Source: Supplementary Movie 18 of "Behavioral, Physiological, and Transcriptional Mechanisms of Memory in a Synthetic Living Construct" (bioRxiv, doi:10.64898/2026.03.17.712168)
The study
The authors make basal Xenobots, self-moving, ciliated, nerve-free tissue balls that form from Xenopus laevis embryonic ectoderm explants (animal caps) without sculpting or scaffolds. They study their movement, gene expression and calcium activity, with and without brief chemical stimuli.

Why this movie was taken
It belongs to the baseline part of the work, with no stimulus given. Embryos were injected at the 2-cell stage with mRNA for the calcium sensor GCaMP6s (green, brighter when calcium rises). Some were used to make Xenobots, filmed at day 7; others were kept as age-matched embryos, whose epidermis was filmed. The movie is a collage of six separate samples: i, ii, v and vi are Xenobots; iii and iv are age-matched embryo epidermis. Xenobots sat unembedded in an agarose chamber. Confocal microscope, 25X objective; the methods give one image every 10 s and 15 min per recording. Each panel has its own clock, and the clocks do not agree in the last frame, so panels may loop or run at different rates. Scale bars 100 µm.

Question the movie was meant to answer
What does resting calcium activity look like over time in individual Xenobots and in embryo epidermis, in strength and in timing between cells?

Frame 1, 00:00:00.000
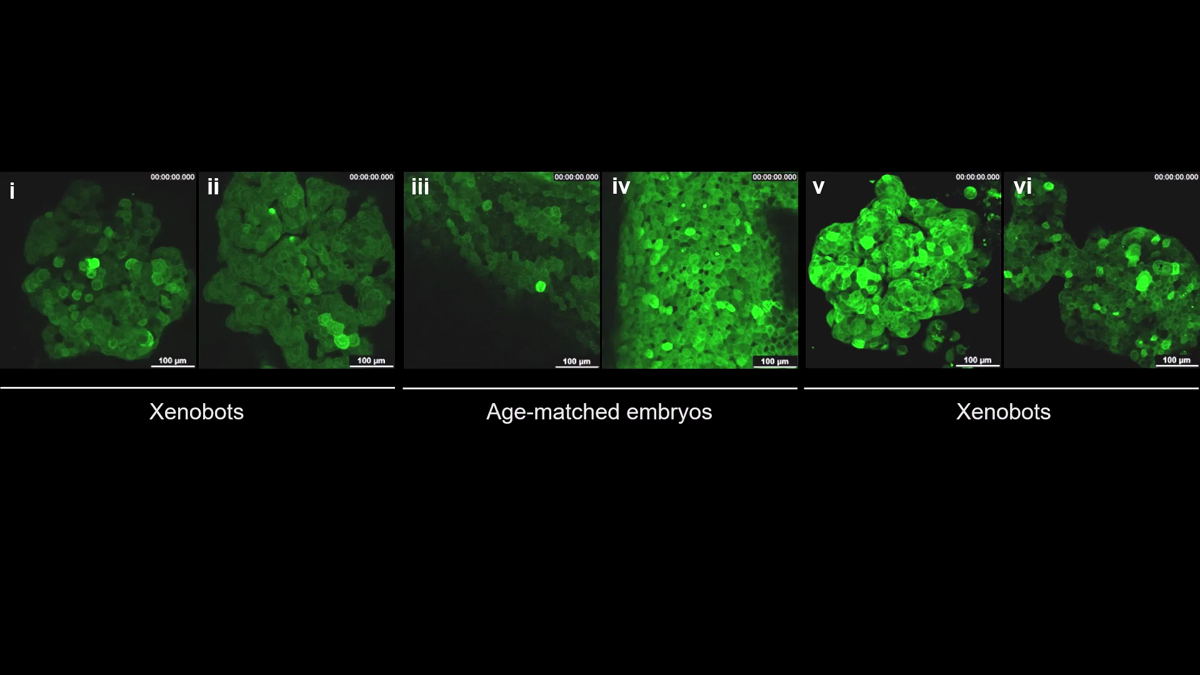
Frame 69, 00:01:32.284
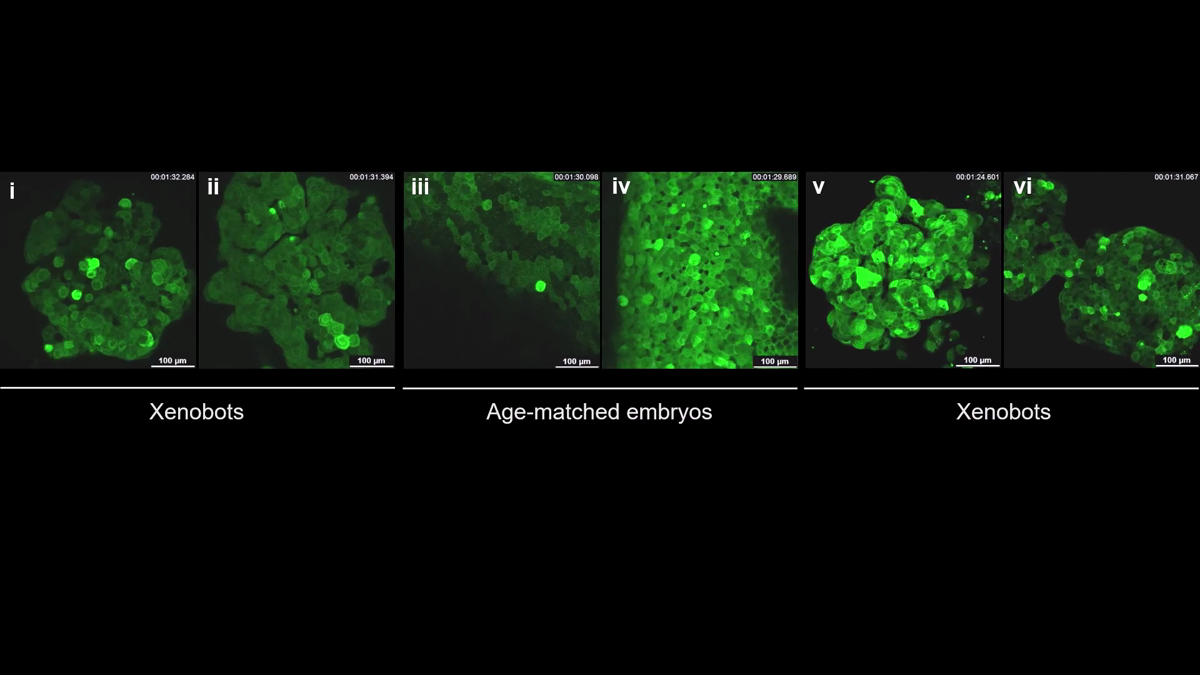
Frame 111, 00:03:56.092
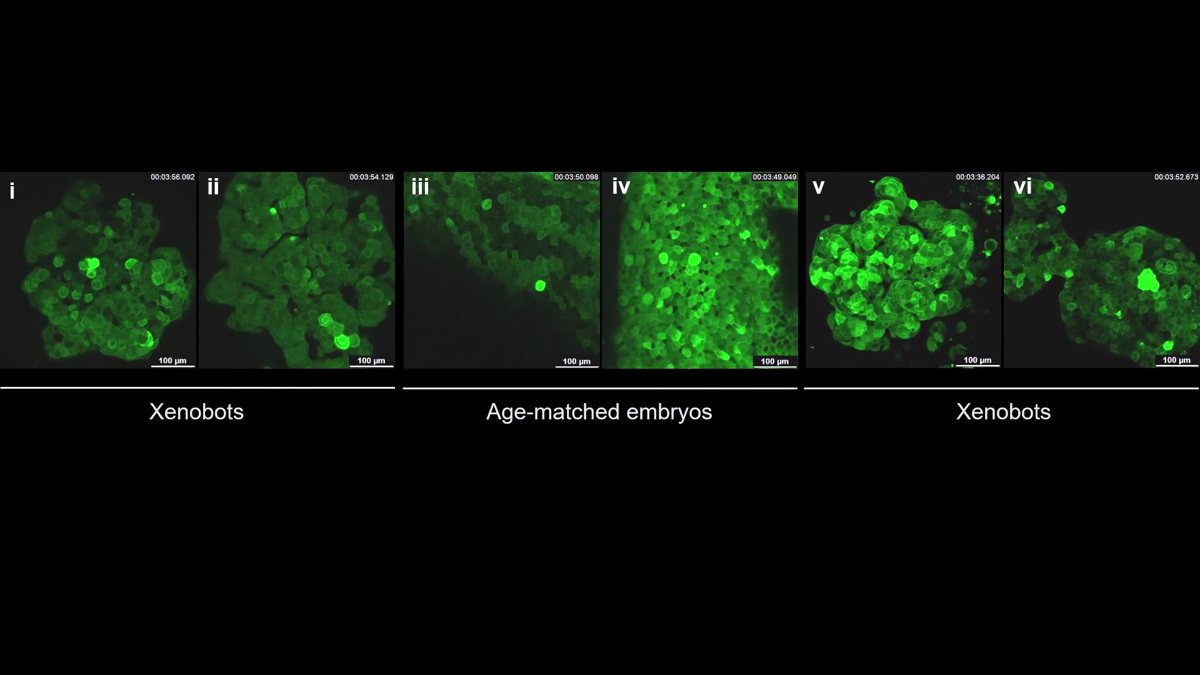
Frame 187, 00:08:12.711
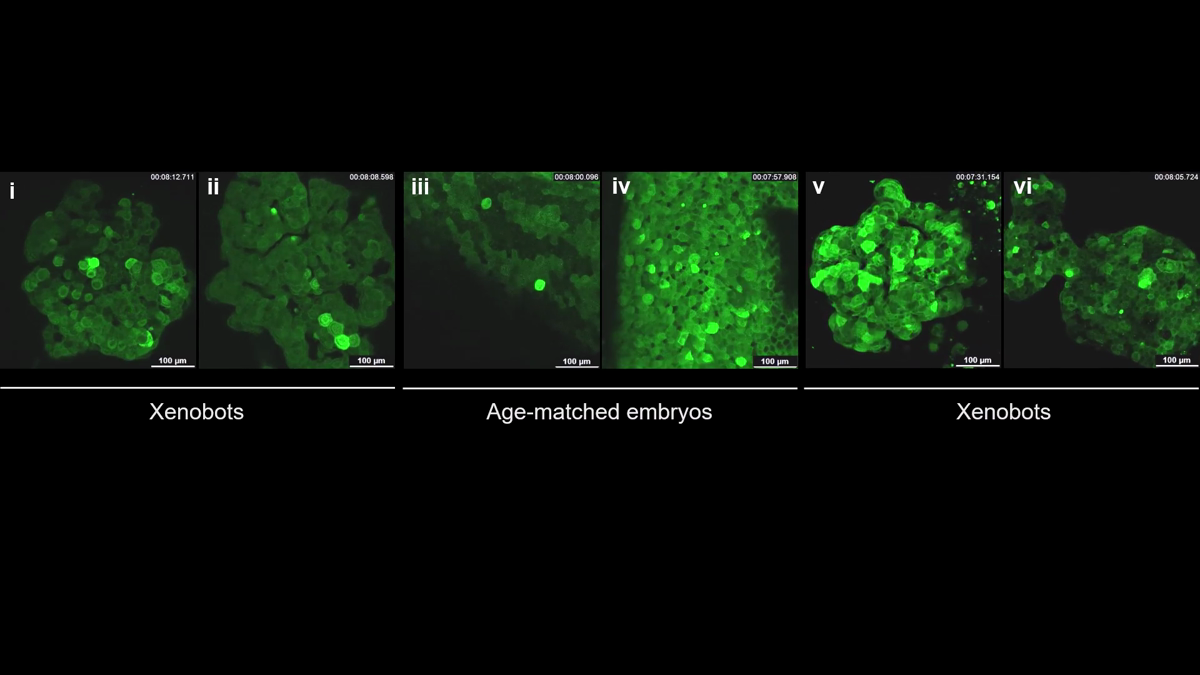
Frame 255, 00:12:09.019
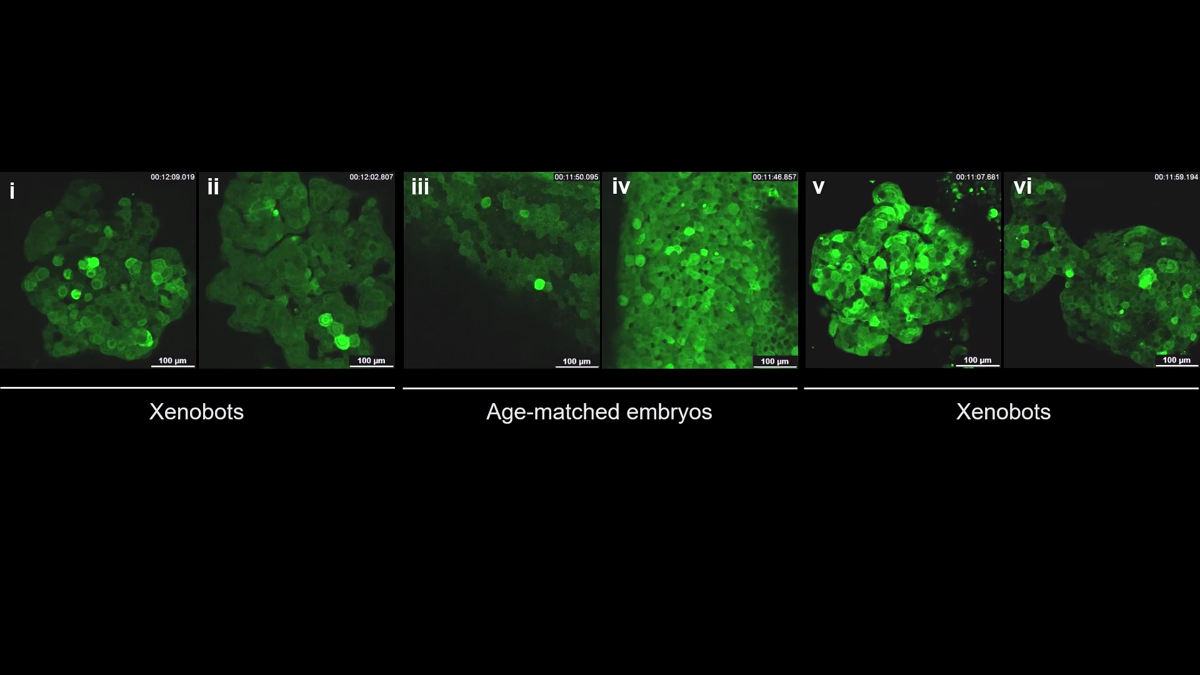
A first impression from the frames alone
Calcium rises may last longer in Xenobots than in embryo epidermis, whatever the activity level. My summary measured typical rises of one image in both epidermal fields, about 20 s in v and vi, and about 30 s in i and ii. The share of active tissue does not separate the groups, because Xenobots bracket the two embryo fields. Duration does separate them in these six samples. Sparse i has especially slow falls: its right-hand cell stays raised for more than a minute and its small lower-right cell takes over a minute to fade. Slower clearance, longer store release or a different mix of active cell types are guesses. Embryo rises sit at the 10 s sampling limit, and only two fields are shown.

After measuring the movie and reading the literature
Calcium flashes: three of six Xenobots run longer
Counting all flashes, 3 of 6 unstimulated Xenobots (including the two quietest in this movie) have longer calcium flashes than two embryo-skin fields, while the 2 busy Xenobots do not, so flash length does not cleanly separate the groups, although a difference of a few seconds among strong flashes remains possible.

The first reader proposed that calcium flashes last longer in Xenobots than in sibling embryo epidermis, whatever the activity level. A group claim needs many animals and faster imaging. Neither exists here: there are two embryo fields, the panels were chosen as extremes, and images come about every 10 s. What can be tested is whether duration separates these samples.

I removed held frames, kept one loop, and cut panel v where it drifts. I then measured the width at half height of cell-shaped brightenings. Artificial flashes of 12-60 s came back within a few seconds of their true length.

Half of the observation holds. The two quiet Xenobots flash for 36 s (i) and 33 s (ii), against 23 s and 20 s in embryos iii and iv, and both differ from both embryos when cell sites are shuffled. Slow fades in panel i are real brightenings in place. The other half fails: busy Xenobots v and vi, at 21 s and 20 s, do not differ from either embryo. Pixel runs agree, with a median of one image in v, vi, iii and iv.

Other movies are split. Movie 19's unstimulated Xenobot is longer (27 s) and Movie 20's is not (22 s). Movie 17 has images about 17 s apart and cannot be compared. Counting all flashes, 3 of 6 Xenobots are longer than both embryos.

One result goes against my reading. Among flashes that more than double the local signal, all six Xenobots rank above both embryos (20-34 s against 17-19 s). For v and vi the excess over iv is 3.7 and 2.5 s, less than one image, and over iii it is indistinguishable from zero. The smallest flashes go the other way, with v shorter than iv by 7.5 s. This subset was chosen afterwards and depends on unmatched display scaling, so I treat it as a possibility. It rules out saying that no difference exists; a difference of the claimed size at every activity level is still unsupported.

Cause is untested. A few repeatedly active cells account for part of the excess in i (28 s without them) but little in ii (31 s). Embryo iii is quiet yet brief, so sparseness alone is not enough. Calcium clearance, store release and cell type are guesses.

The paper plots variance against correlation (Fig 5E); Fig 6 concerns stimuli. I found no baseline flash duration in its text or supplement. Epithelial spikes of tens of seconds with strong individual variation are known from fly embryos, and GCaMP6s bursts from Xenopus multiciliated cells. What is left is a question for the authors' 30 Xenobots and 22 embryos.

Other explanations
1. A small general lengthening in Xenobots (2-4 s, strong events), for example slower clearance. For: dF/F>1 events, 6 of 6 Xenobots above 2 of 2 embryos; unsaturated dF/F>1 events still give v-iv 4.3 [1.4, 7.0] and vi-iv 3.6 [1.2, 5.8]. Against: post-hoc subset; relative rise depends on an assumed display black level and unmatched scaling; v and vi against iii include zero; small events reverse; all-event medians overlap. About 0.3.
2. Some Xenobots contain slow cells (cell type, health, calcium handling). For: in-place slow fades in i; i, ii and Movie 19 'before' differ from both embryos at site level. Against: few cells in i and ii, cell types unmarked, two embryos only. About 0.45 as the local cause; compatible with the best explanation.
3. Sampling, display or motion makes i and ii look long. For: 10 s images, saturation, edge motion in ii (16 of 52 candidates rejected); in i, unsaturated dF/F>1 events fall to 23 s [18-34], n=9. Against: all unsaturated events still give 33 and 31 s; i drifts <0.3 px. About 0.2 for most of the excess.
4. A difference below ~15 s resolution. Not excluded; cannot be tested here.
5. More sensor buffering calcium in i and ii. Active-cell baselines 97 and 83 against 115 in iv give no support; unmatched display scaling leaves it open.

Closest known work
Nearest opened: PMC4510484 (by passage): single-cell calcium spikes in Drosophila embryo epithelium, mean 26 s with a dye and 44 s with GCaMP, activity strongly variable between embryos. Same: tens-of-seconds single-cell spikes and large individual variation. Differs: fly, no explant or Xenobot comparison. PMC11942550 (by passage): GCaMP6s bursts, mostly in multiciliated cells, in stage 21-22 Xenopus epidermis; same tissue and sensor, no Xenobots, no matching duration found. PMC10794468 (by passage): Xenopus embryo GCaMP6s at 2 s per image, whole-embryo signals. PMC12015265 (by passage): Xenobot against embryo transcripts, calcium-binding and channel genes raised; no calcium kinetics in passages read. PMC5317010, PMC8601605: not opened, search openings only. Left as new: only the untested possibility that some Xenobots have slower flashes than sibling epidermis.

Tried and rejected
Tests the group claim needs and that cannot be run here: more embryos (only two fields, both picked as extremes), imaging at 1-2 s, matched sensor dose and display, and pump inhibitors. My first draft said no amplitude class put v and vi above both embryos; that was wrong for dF/F>1, and the check lowered my confidence. Autocorrelation of the most variable pixels: iii and ii contaminated by ring-shaped edge motion and v by drift, so only iv against vi is used; vi is 0.03-0.05 higher at lags 1-3, and in the other direction from 'identical'. Motion-shaped events removed by shape and best-shift tests; order unchanged. Stimulated panels at 3 h and 24 h (20-25 s) are not baseline and were not used. Movie 17 (36 s) dropped for its interval. One run returned no output and was redone.

